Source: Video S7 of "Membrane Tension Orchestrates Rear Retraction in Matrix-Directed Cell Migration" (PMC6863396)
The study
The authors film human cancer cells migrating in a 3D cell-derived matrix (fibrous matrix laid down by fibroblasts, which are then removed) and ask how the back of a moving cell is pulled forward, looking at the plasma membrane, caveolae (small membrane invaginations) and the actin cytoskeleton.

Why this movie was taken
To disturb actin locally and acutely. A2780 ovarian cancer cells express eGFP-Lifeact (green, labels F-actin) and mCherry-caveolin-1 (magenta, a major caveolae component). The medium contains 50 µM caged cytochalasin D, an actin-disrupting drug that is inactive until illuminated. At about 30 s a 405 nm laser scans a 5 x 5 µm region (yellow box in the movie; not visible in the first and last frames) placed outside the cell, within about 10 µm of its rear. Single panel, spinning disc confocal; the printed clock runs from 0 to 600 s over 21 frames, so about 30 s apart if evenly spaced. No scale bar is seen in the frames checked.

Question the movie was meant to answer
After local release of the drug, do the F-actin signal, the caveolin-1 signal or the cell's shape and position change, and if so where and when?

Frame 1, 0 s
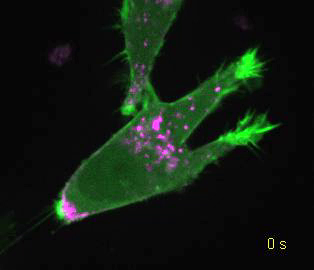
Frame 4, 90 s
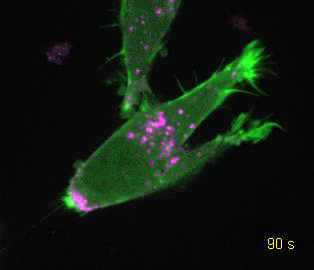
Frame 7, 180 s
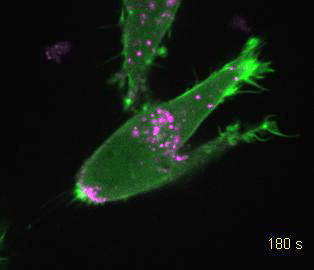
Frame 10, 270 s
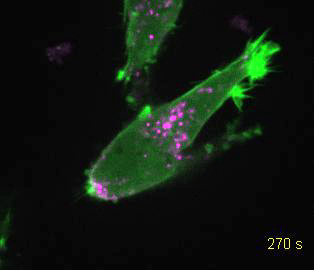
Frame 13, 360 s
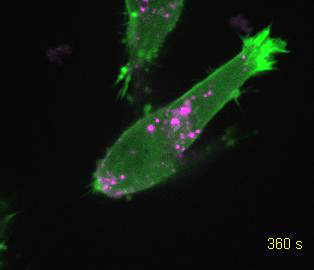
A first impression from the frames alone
Caveolin-1 leaves the rear cap before the rear F-actin patch declines. Frames: the caveolin-1 cap thins while still compact through 180 s, when the adjoining Lifeact patch is nearly unchanged. The patch then falls mainly between 240 and 420 s. If caveolae depended simply on dense F-actin, actin should fall first. Inference: the drug may change contractility, filament turnover or membrane tension before bulk F-actin drops, with caveolae responding to that. Alternatively the cap was already declining, because the pre-pulse baseline is about one interval.

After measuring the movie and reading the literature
Rear caveolin dims before actin patch, one cell
In the one cell filmed, after an actin-disrupting drug is released behind it, caveolin at the cell's rear dims gradually while the bright actin patch holds for about four minutes and then drops; how large the lead is depends on how fading is corrected, and whether the drug causes that order is untested.

What could not be tested comes first: there is one treated cell, two frames before the pulse, and no light-only or drug-only movie with both channels. Everything below is 1 of 1 cell.

The rear carries an outer F-actin patch and, just inside it, a caveolin-1 cap. The reader's description is right in the raw pixels. In a region moving with the edge, caveolin averages 0.84 of its starting value at 90-210 s while the actin patch averages 1.08; fitted half-times are 208 s (88-262) and 308 s (283-333). The lead appears in 18 of 18 combinations of region and threshold, median 104 s. Both channels clip, but an equal actin loss, re-clipped in simulation, would have been visible.

The size of the lead is much less sure. Perinuclear caveolin in the same cell also falls. Dividing by it, close to the authors' own normalisation, cuts the median lead to 36 s, with a lead in 13 of 18 settings, and in one fit the half-times overlap: 277 s (163-350) against 287 s (260-311). The brightest pixels of both signals fall together near 320 s. An untreated cell in Video S6 loses a similar raw amount in the same span, though it is flat (0.99) once normalised to the rest of the cell, which counts in favour of a small real effect here. A second untreated cell, in Video S5, fluctuates by 25-30%. Opposite brightness changes in two pieces of debris suggest a focus or tilt change near the time actin falls.

The interpretation cannot be judged. Tension, contractility and cavin were not imaged, and cytochalasin may cap filaments and change turnover before Lifeact mass drops. A persisting patch therefore does not show that the actin linked to caveolae was intact. That the drug caused the timing is inference.

The source paper calls the two losses 'concomitant', shows this cell at 1, 5 and 10 min, and plots only rear caveolin at 10 min against light-only cells, N>30 per condition. Fig S7H shows a light-only cell that keeps its caveolin, supporting the final loss but not the order. Its model has F-actin falling first and caveolae following. None of the five papers opened, in the passages read, reports the order.

Verdict: joint loss is known; caveolin falling first is a visible single-cell trend of uncertain size, with about a one in five chance of being a real response to the drug. The authors' original stacks, measured in both channels at every frame against light-only cells, would settle it.

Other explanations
1. A real early partial caveolin loss caused by the drug, through tension, contractility or turnover, before bulk F-actin falls (about 25%). For: raw lead 18 of 18 settings, 13 of 18 after the harshest correction; clipping excluded; normalised untreated cell flat. Against: one cell, no tension, myosin or cavin readout; unresolved by one normalised fit; no two-channel control.
2. Focus or tilt change takes cap and patch out of the section at different times (about 10%). For: opposite debris changes, strongest near 270-360 s. Against: caveolin puncta visibly leave the cap inward, cell outline stays sharp.
3. Decline or reorganisation already under way before the pulse (overlaps with the others; cannot be excluded). For: lower protrusion already dimming at 0-30 s. Against: rear caveolin flat at 0-60 s.
4. Clipping or colour compression (about 5%). Against: re-clipping simulation.
5. Logic: a persisting Lifeact patch does not show that cortical actin linked to caveolae, or filament turnover, was intact; cytochalasin can cap filaments before mass is lost (established knowledge). A true lag would still not separate actin-dependent from actin-independent loss.

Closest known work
Nearest, PMC6863396 (source, opened): same cell, same joint loss, called concomitant; left as new is only the frame-by-frame order in this one cell. PMC7984637 (opened, passages): follow-up model; states F-actin or contractility perturbation disrupts caveolae; no measured order found. PMC11509677 (opened, passages): in RPE1 cells membrane tension disassembles rear caveolae and breaks their F-actin link; cites actin or myosin inhibition blocking rear localisation; no two-channel kinetics after local actin drug seen. PMC8076160 (opened, passages): blebbistatin alters caveolin-1 vesicles, cites cytochalasin D clustering; different cells, fixed treatment times. PMC8800513 (opened, passages): formin inhibition lowers and clusters caveolin-1; no timing of rear loss. Searches cover titles and abstracts of open papers only and found no report of the order.

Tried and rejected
My first draft said the lead disappears with normalisation; a fuller test shows it shrinks but stays in 13 of 18 settings, and that the untreated cell is flat once normalised, so I withdrew that wording. Saturation as cause: rejected by simulation. Simple bleaching: unproven, since perinuclear caveolin falls but second cell and whole field do not steadily. Lateral drift: debris moves only up to about 4 px and the region follows the edge. Some area>80 metrics gave meaningless half-times and were discarded. Video S5 tracking failed near the end of its pre-shock part; used only as a rough noise range. Video S3 is transmitted light. No speeds quoted because box and figure scales disagree.

